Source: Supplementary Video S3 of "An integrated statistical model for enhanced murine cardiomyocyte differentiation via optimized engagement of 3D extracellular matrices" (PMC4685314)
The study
The authors encapsulate single murine induced pluripotent stem cells in soft 3D poly(ethylene glycol) (PEG) hydrogels, with or without mixtures of collagen type I, laminin-111 and fibronectin. They culture them for 21 days without added soluble differentiation factors and ask how the matrix formulation affects differentiation into cardiomyocytes.

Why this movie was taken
It is one of three movies of intracellular calcium in such cultures. After 21 days the gels were loaded with the calcium indicator Fluo-4 AM (shown in grey; brighter when calcium rises), rinsed in Tyrode's solution and filmed live at 37 °C on a spinning disk confocal with a 20× objective. Single panel, one fluorescence channel. The text suggests this is the PEG control without added matrix protein, but the caption does not name the formulation, so this is not certain. Recordings in the study were made at 15–30 frames per second for 30 to 120 s; the exact rate and the scale of this file are not stated, and many frames are duplicates.

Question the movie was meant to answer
How do Fluo-4 intensity and the position or shape of the cells behave over time in this culture?

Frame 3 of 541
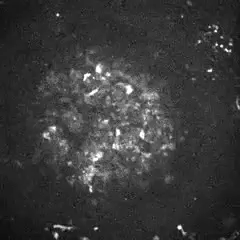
A colony of cells, probably grown from one or a few induced pluripotent stem cells over 21 days in the soft PEG gel, forms the loose, roughly round cluster in the centre, with smaller groups and elongated or rounded single cells around it. Living cells trap Fluo-4 when their esterases cleave the AM ester, so brightness reports free cytosolic calcium, but also how much dye each cell holds.

If some cells have become cardiomyocytes, the known cycle is that an action potential opens L-type calcium channels, the entering calcium triggers ryanodine receptors to release more from the sarcoplasmic reticulum, and the myofilaments shorten; SERCA and the sodium-calcium exchanger then clear the calcium. Gap junctions would synchronise neighbours. The movie tests for such rhythmic transients and linked movement; undifferentiated or other cell types could instead stay quiet or flicker independently.

At this moment the colony is unevenly loaded: most cells are dim, some with rounded outlines, while scattered compact or elongated cells are very bright. Those could be at high calcium, but dye-rich, dying or compartment-trapped cells would look the same, as might the bright specks in the outlying cluster. One frame cannot separate resting from active cells, or show beating.

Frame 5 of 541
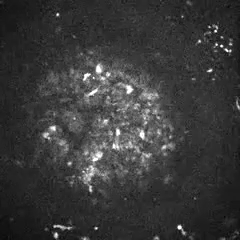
The colony shows no calcium transient or contraction over this interval. The bright compact and elongated cells, inside the colony and around it, keep their brightness, shape and spacing. Among the dim cells only the fine grain changes and some rounded outlines blur, which is probably camera noise and video compression rather than calcium release.

This says little about whether any cells have become cardiomyocytes. If the file plays near the recorded rate, the interval is about a tenth of a second or less, and duplicate frames could make it shorter still. In cardiomyocytes generally, calcium rises within tens of milliseconds but takes hundreds to fall, and spontaneous beats can be a second or more apart, so this could simply be a pause between beats. Equally, the bright cells may just hold more dye or have a steadily high calcium level. A longer stretch is needed to tell these apart.

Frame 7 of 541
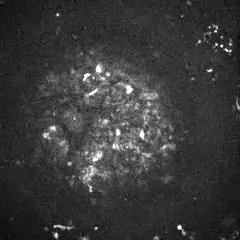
The colony stays quiet: no cell shows a clear Fluo-4 rise, and none shortens or pulls on its neighbours. The bright compact and elongated cells keep their brightness and spacing, and so do the single cells and speckled cluster outside the colony. A contracting patch would be expected to drag these bright cells as landmarks, so any beating muscle here is either between beats or too weak to move them.

Some dim, rounded outlines that had blurred are crisp again, including the one beside the bright compact cell near the top of the colony. They return in the same place without a wider brightening, which supports the earlier reading of noise and compression rather than calcium release.

The interval is still probably only about a tenth of a second, so this quiet fits a pause between beats as well as non-excitable cells. The steady bright cells could be dye-rich or hold high calcium.

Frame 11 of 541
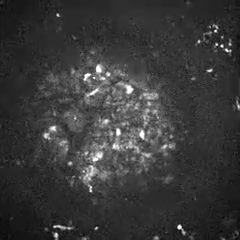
A brief twitch probably passes through the culture and has mostly relaxed by now. The bright cells inside the colony shift slightly toward the flank that faces the outlying speckled cluster in about one frame step, then drift back over the next two. The cluster and the single cell below it move the opposite way, toward the colony. Stage drift would carry every cell in the same direction, so this converging movement suggests that some cells shorten and pull on the others through contacts or the soft gel. The quick pull and slower return fit cardiomyocyte contraction and relaxation, and the earlier quiet now looks more like a pause between beats.

Fluo-4 shows no clear matching rise. The contracting cells may be poorly loaded or out of focus, or their transient may be lost in the noise. The bright cells move without visibly brightening, so they are probably passive landmarks, although the cores of the brightest are already at the top of the display range and could hide a rise. The shift is only about 1% of the colony's width, so a repeat is needed to confirm beating.

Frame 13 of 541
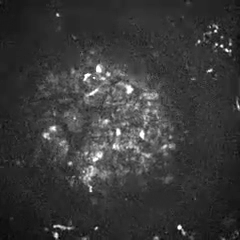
The colony is back at rest, and neither a second twitch nor a calcium transient follows. The bright elongated cell near the top of the colony and the compact cells around it hold their spacing, as does the outlying speckled cluster, so nothing is measurably pulling on them now. This fits muscle that has finished relaxing, but the earlier twitch is still a single event and not yet a rhythm.

Fluo-4 adds little support for the twitch. In cardiomyocytes generally, SERCA and the sodium-calcium exchanger take hundreds of milliseconds to clear calcium, so a fading tail might be expected. The broad, dim rounded patch in the left half of the colony softens slightly, but no more than the flicker elsewhere. The interval is probably too short to reveal a small decline, and the contracting cells may still be poorly loaded or out of focus.

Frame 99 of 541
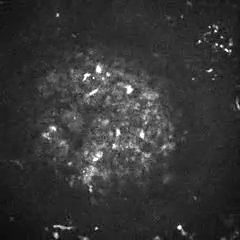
The twitch has become a rhythm, which makes spontaneous cardiomyocyte beating the best explanation and replaces the earlier reading of a single unconfirmed event: nine further pulls have passed, one about every nine frames. In the latest, the colony's bright cells jump slightly toward the flank facing the outlying cluster while the cluster and the single cell below it move toward the colony. They recoil soon after and stay still for several frames. Cells lying beyond the opposite, lower edge of the colony move about as far but away from it, and the group at the colony's left edge moves about half as far. These differing directions argue against stage vibration and suggest more than one centre of pull, with the elastic gel or cell contacts transmitting it.

Between beats, the bright cells sit in the same places and arrangement as at the earlier rest, so repeated cycling has not visibly rearranged the colony.

Fluo-4 still shows no clear rise with the pull, so the calcium transient expected to drive it is not resolved. Instead the whole culture has dimmed by about 7%, as bleaching would do. A compact cell low in the colony and a small central one have lost about 13%, so dye leakage, falling calcium or a focus shift may add to the bleaching there. The beat rate in seconds remains unknown without the true frame rate.

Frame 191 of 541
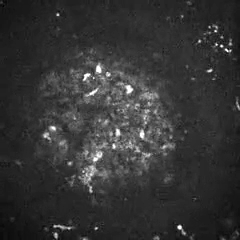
The colony keeps beating, and many cycles have left its resting arrangement essentially unchanged. After the latest pull, the bright compact and elongated cells are back among the same neighbours and the outlying cluster is again at its resting distance. Each contraction therefore appears to deform the gel and cell contacts elastically, without lasting rearrangement.

In the latest beat the pull is caught partway: the colony's bright cells and the outlying cluster move about a third to a half of the distance in one image, reach full displacement in the next, and recover almost completely in the one after, so the phases of shortening and relaxation are barely sampled. The isolated cell beyond the top of the colony also moves inward, while the cells beyond its lower edge again move outward. Contracting cells probably pull on the surrounding gel from several sides, and possibly from outside the field.

Fluo-4 still shows no rise that stands out with the pull, and the sharper cell outlines now look like image processing. Repeated beating supports functional cardiomyocytes, but their calcium cycling remains unresolved, perhaps because they are poorly loaded or out of focus.

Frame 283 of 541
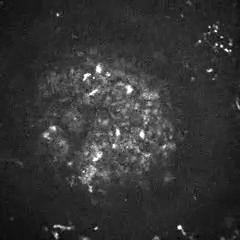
The colony is still beating with the same mechanics, so its contractile cells have kept up repeated excitation and relaxation without visible fatigue or remodelling. Between beats, the bright compact and elongated cells, the outlying cluster and the single cells occupy the same resting places as before.

The latest beat begins from several still images. The colony's bright cells start to move, then jump toward the flank facing the outlying cluster, while the cluster and the elongated cell at the field edge below it move toward the colony. The colony's cells are most of the way back in the next distinct image and at rest in the one after. In cardiomyocytes generally, relaxation follows calcium clearance and cross-bridge detachment, and here elastic recoil of the gel probably helps. With only about three images per twitch, this beat cannot show whether relaxation is slower than the pull.

Fluo-4 again shows no brightening that accompanies the pull and fades afterwards. The bright cells show no visible change in signal while displaced, so motion, not calcium, remains the evidence for beating. The true rate is still unknown.

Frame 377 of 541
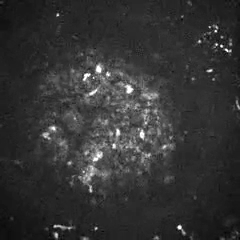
The contractile cells are still beating, with no visible loss of strength or change of pattern, so this culture keeps cycling spontaneously throughout the stretch sampled so far. In the latest beat the pull is spread over two images: the colony's bright compact and elongated cells move about halfway toward the flank facing the outlying cluster, complete the movement in the next image, and are almost back in the one after, with no second pull before this frame. The previous two beats showed the opposite, a pull in one image and a return over two. The apparent speeds of shortening and relaxation therefore depend on where the images fall in the beat, and no asymmetry can be claimed.

Between beats, the bright cells, the cluster and the single cells keep their earlier spacing, so the gel and cell contacts still recoil elastically.

Fluo-4 again shows no rise and fall locked to the pull. The rounded group at the colony's left edge holds nearly the same signal as before, so it gives no evidence of calcium cycling or of further dye loss.

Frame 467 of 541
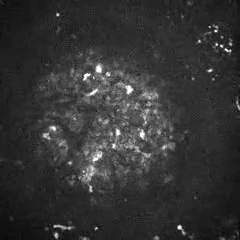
The contractile cells are still beating with the same mechanics, so the culture sustains spontaneous excitation and relaxation late into the recording. From rest, the colony's bright cells jump slightly toward the flank facing the outlying cluster while the cluster and the single cell below it move toward the colony. The colony's cells are about halfway back in the next distinct image and at rest in the one after. The tissue then returns to its earlier resting arrangement, so the gel and cell contacts have still not visibly yielded to repeated loading.

Fluo-4 again shows no rise that peaks with the pull and fades during relaxation. A rounded outline beside the bright compact cell in the colony's upper right sharpens around this beat but persists at rest, so it is not a resolved transient. The rounded group at the left edge keeps its signal, so neither further dye loss nor a calcium change is evident there.

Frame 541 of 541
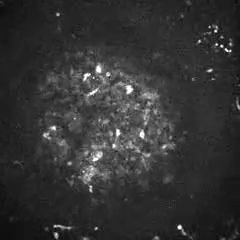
The contractile cells complete another beat at the end of the recording and return to rest, so spontaneous beating has persisted with no visible fatigue or remodelling. The colony's bright cells shift slightly toward the flank facing the outlying cluster, then further in the next distinct image, while the cell below the cluster moves toward the colony. Most of the displacement is gone one image later, and the colony's bright cells end at the spacing they had at the earlier rest.

Here shortening takes at least as many images as most of the recovery. Over all the beats, the return looks slower than the pull in only about half, so sparse sampling leaves the time course uncertain.

Fluo-4 still shows no rise and fall locked to the pull. A faint link between two bright cells in the lower colony appears around the beat but persists at rest, so it is probably compression. Overall, motion supports functional cardiomyocytes, probably electrically driven, while their calcium transients, number and exact position remain unresolved.

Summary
Contractile cells, probably cardiomyocytes derived from the iPSCs, beat in this culture throughout the movie. In cardiomyocytes generally, an action potential admits calcium, the sarcoplasmic reticulum releases more, the myofilaments shorten, and calcium removal lets them relax. Only the mechanical end of that chain is clearly seen here. The first twitch comes just before frame 11. In each beat the colony's bright cells move toward the flank facing the outlying speckled cluster, the cluster moves toward the colony, and all recoil. Cells beyond the colony's lower edge move away from it instead.

There are 58 beats, one every 9.2 frames, with none missed. If the file covers the study's 30–120 s, that is roughly 0.5–2 beats per second, but its timing is unknown. Unmodified mouse embryonic stem cell-derived cardiomyocytes beat about 43 times per minute [PMC4575154], within that range. Cells return to the same place each time, so the gel and contacts recoil elastically.

The culture dims by about 10%, mostly in the first 60–100 frames, as bleaching would do. Two colony cells lose more.

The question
The movie answers partly. Position is clear: cells move briefly and rhythmically, by about 1% of the colony's width, and return to rest. Cell shape barely changes, so I cannot identify which cells shorten.

Fluo-4 is unclear. No single beat shows a rise above noise, whereas in the study's Video S1 the cell cluster brightens by about 35% at every beat and fades slowly, so the method can show transients. Averaging all beats and correcting for movement leaves about 1% brightening in dim cells of the lower-left colony and about 3% dimming along the flank facing the cluster; both fade more slowly than the movement. A weak calcium transient could brighten the first region, but the opposite sign of the second points to tilt, focus or compression. The brightest cells' cores are clipped and could hide a rise. The kymograph's darkening and flashes are cells moving off and onto the line. Beating supports cardiomyocyte function; calcium cycling is not demonstrated, and the gel formulation cannot be judged.

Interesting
First, the rhythm is strikingly regular, to about 2% of the beat interval, suggesting one dominant pacemaker, or electrical pacing, which the background does not mention. Video S1 beats less evenly, with intervals varying by about 6%, so at least that culture looks unpaced. I am confident of the regularity, not its source. Voltage-dye mapping without stimulation, with ivabradine or a gap-junction blocker, would test this.

Second, separated groups and isolated cells move with each beat, most toward the colony and some away, so there may be more than one centre of pull. The gel may carry force, or unseen processes may connect the cells. Elsewhere, heart cells about 100 micrometres apart on an elastic gel synchronise without contact [PMC5797104]. The movement is certain, its route is not. Beads embedded in the gel would map strain; blebbistatin should abolish it while largely sparing excitation.

Third, a compact lower-colony cell and a small central cell lose about a fifth to a quarter of their signal, the first mostly by about frame 110, the second more gradually. That exceeds the general fading, although clipping understates fading in the brightest cells. Dye leakage, falling calcium or a local focus shift are possible; I have low confidence in any one. A ratiometric indicator, a viability dye and z-stacks would distinguish them.

